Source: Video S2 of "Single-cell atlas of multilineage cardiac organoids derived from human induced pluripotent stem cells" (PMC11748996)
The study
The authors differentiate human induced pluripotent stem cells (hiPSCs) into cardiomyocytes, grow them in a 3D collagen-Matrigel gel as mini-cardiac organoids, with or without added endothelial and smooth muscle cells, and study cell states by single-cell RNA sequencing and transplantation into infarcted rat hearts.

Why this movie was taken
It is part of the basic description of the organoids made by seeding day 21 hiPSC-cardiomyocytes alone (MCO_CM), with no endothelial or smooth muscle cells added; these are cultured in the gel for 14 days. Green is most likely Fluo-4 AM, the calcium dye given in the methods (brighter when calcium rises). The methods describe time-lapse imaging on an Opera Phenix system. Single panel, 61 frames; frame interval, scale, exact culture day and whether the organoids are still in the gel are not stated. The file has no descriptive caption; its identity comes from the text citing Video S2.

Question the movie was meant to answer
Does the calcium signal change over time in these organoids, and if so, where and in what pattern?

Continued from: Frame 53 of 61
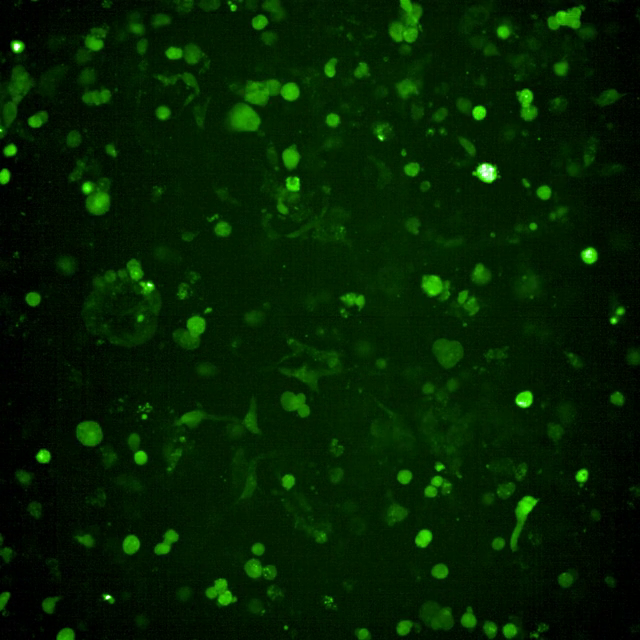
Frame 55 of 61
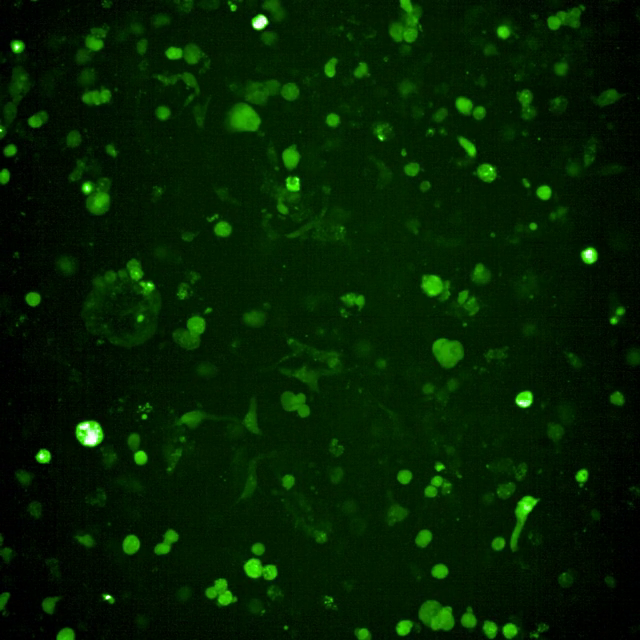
Widely spaced spread cells recover together while several rounded pacemakers begin new cycles, so the two groups still look separately timed. By frame 54 the left-edge elongated cells and the faint broad cells near the central spindles have lost most of their frame 53 signal, repeating the brief shared transient seen at 37 to 38.

The heart-shaped cluster fires as one unit at 54, four frames after its last onset, and is only partly recovered at 55. The speckled unit above it is bright at 53, dim at 54 and bright again at 55, which again argues against one-to-one locking. The large left-hand cell fires at 55, seven frames after 48.

The round cell near the top edge again climbs over two steps, as it did before 48; its repeated slow rise could reflect gradual calcium leak before release, or poorly synchronized release. The touching lower pair rises together, but two adjacent upper-right cells swap: one fades as the other fires, so any coupling between them is weak or delayed.

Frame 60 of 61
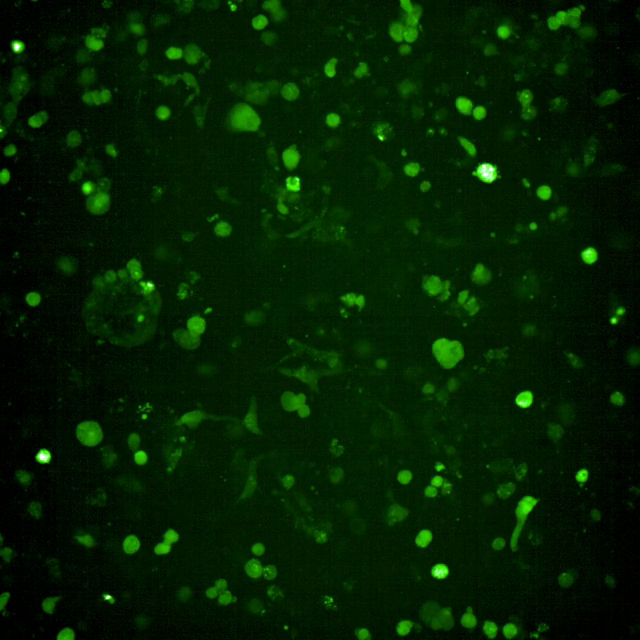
Several separate pacemakers complete another cycle, and one proves steadier than it first appeared. The speckled upper-right cell rests through frame 59 and surges at 60, seven frames after its last event, which fits self-pacing and argues further against injury. The heart-shaped cluster recovers by 56 and fires as one unit at 59, five frames after 54, so its single intervals wander around four frames.

The large left-hand cell holds high calcium through 57 and then loses most of it in one step, as expected if a prolonged action potential ends and SERCA and the exchanger quickly clear the cytosol. The large dim body's wall fires once more, faintly, at 58, twelve frames after 46, so its early regular rhythm has not returned. The small boxy cell rises at 56 and subsides by 59, further weakening irreversible calcium overload.

The speckled unit fires at 55 and 57 but not clearly at 59, another slip in its two-frame rhythm. Of the two adjacent upper-right cells, one fires at 58 while its neighbour stays dim until 60, consistent with weak coupling. The widespread spread cells share only a faint rise at 59, six frames after 53, so their common rhythm is weakly caught here rather than clearly absent.

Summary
These hiPSC-derived cardiomyocytes act mostly as many small pacemakers, with one sparse set of spread cells that fires together across the field. The signal, most likely Fluo-4, rises quickly and falls in single cells and clusters, often without visible shortening. In other hiPSC-cardiomyocytes, spontaneous transients need calcium entry through L-type channels, ryanodine-receptor release and SERCA reuptake (PMC3069979).

The heart-shaped cluster fires as one unit every three to five frames (2, 6, 10, 13, 17, 22, 26, 30, 34, 38, 43, 46, 50, 54, 59; about 4.1 on average), so its lobes are probably coupled by gap junctions. The lower-edge cluster averages 3.5 frames and the speckled unit about 2.2, so neither is locked to it. The large left-hand cell fires at about 2, 9, 17, 26, 34, 40, 48 and 55, usually with long plateaus. The upper cluster fires only at 6, 18, 34 and 50 and fades over several frames. The speckled upper-right cell surges at 5, 10, 14, 25, 30, 38, 46, 53 and 60, recovering between events. The wall of the large dim body lights up strongly at 19, 27, 36, 39 and 46 and faintly at 2, 10 and 58. The spread cells fire together clearly at 7, 21, 26, 37 and 53 and faintly at 12, 16, 42, 49 and 59. The central spindles never respond.

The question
Yes, the calcium signal changes repeatedly, mainly as local, unsynchronized transients. Frame 36 shows this well: the large body's wall, the upper cluster and the large left-hand cell are high while the heart-shaped cluster is low; by 60 the heart-shaped cluster is high and those three are low. Lobes within a cluster often fire together, and two touching pairs keep nearly the same time throughout, but other touching cells do not. Only the spread cells show longer-range timing, and theirs is tight.

The movie answers whether and where clearly, but the pattern only partly. The unknown frame interval prevents beat rates and may hide fast beats or distort apparent rhythms. In the paper's other movie a continuous tissue brightens almost as one over about six frames and dims in one or two, the reverse of a usual cardiac transient. Sampling slower than the beat could produce this, and could act here too if the settings were alike. Nor can this movie establish contraction, cell identity or connections through depth.

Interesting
First, distant spread cells share brief transients, often about five frames apart, with closely matching traces from the left edge to the broad cells near the central spindles and a curved strand. I am confident of the synchrony but unsure of its cause. A sparse network partly out of focus is likeliest; non-myocytes can also couple electrically to cardiomyocytes (PMC10538996), and an outside trigger is possible. Faster volumetric imaging, gap-junction block and cutting the strand would test it.

Second, the large dim body's wall fires all round within one frame step and recovers in the next, every eight or nine frames up to 36 and then unevenly. Its outline does not measurably shrink. It could be a shell of coupled cardiomyocytes around a cavity, or one vacuolated cell. Confocal stacks with troponin, nuclear and connexin-43 staining, plus a gap-junction blocker, would distinguish these.

Third, two small cells beside the speckled unit each show one slow calcium rise and fall over about 25 to 35 frames, the touching cell peaking near 26 and the next near 33, while the speckled unit keeps beating. IP3-linked store release, found in other hiPSC-cardiomyocytes (PMC3069979), calcium entry in a stressed cell, or a non-myocyte identity could explain this; all are guesses. IP3-receptor block and later cell-type staining would help.

Fourth, the large left-hand cell holds calcium high for several frames, then often clears it mostly in one step. A prolonged action potential is my moderate-confidence guess; slow release, sparse sampling or signal saturation could contribute. Simultaneous voltage and ratiometric calcium imaging, with L-type channel or SERCA inhibitors, would separate them.

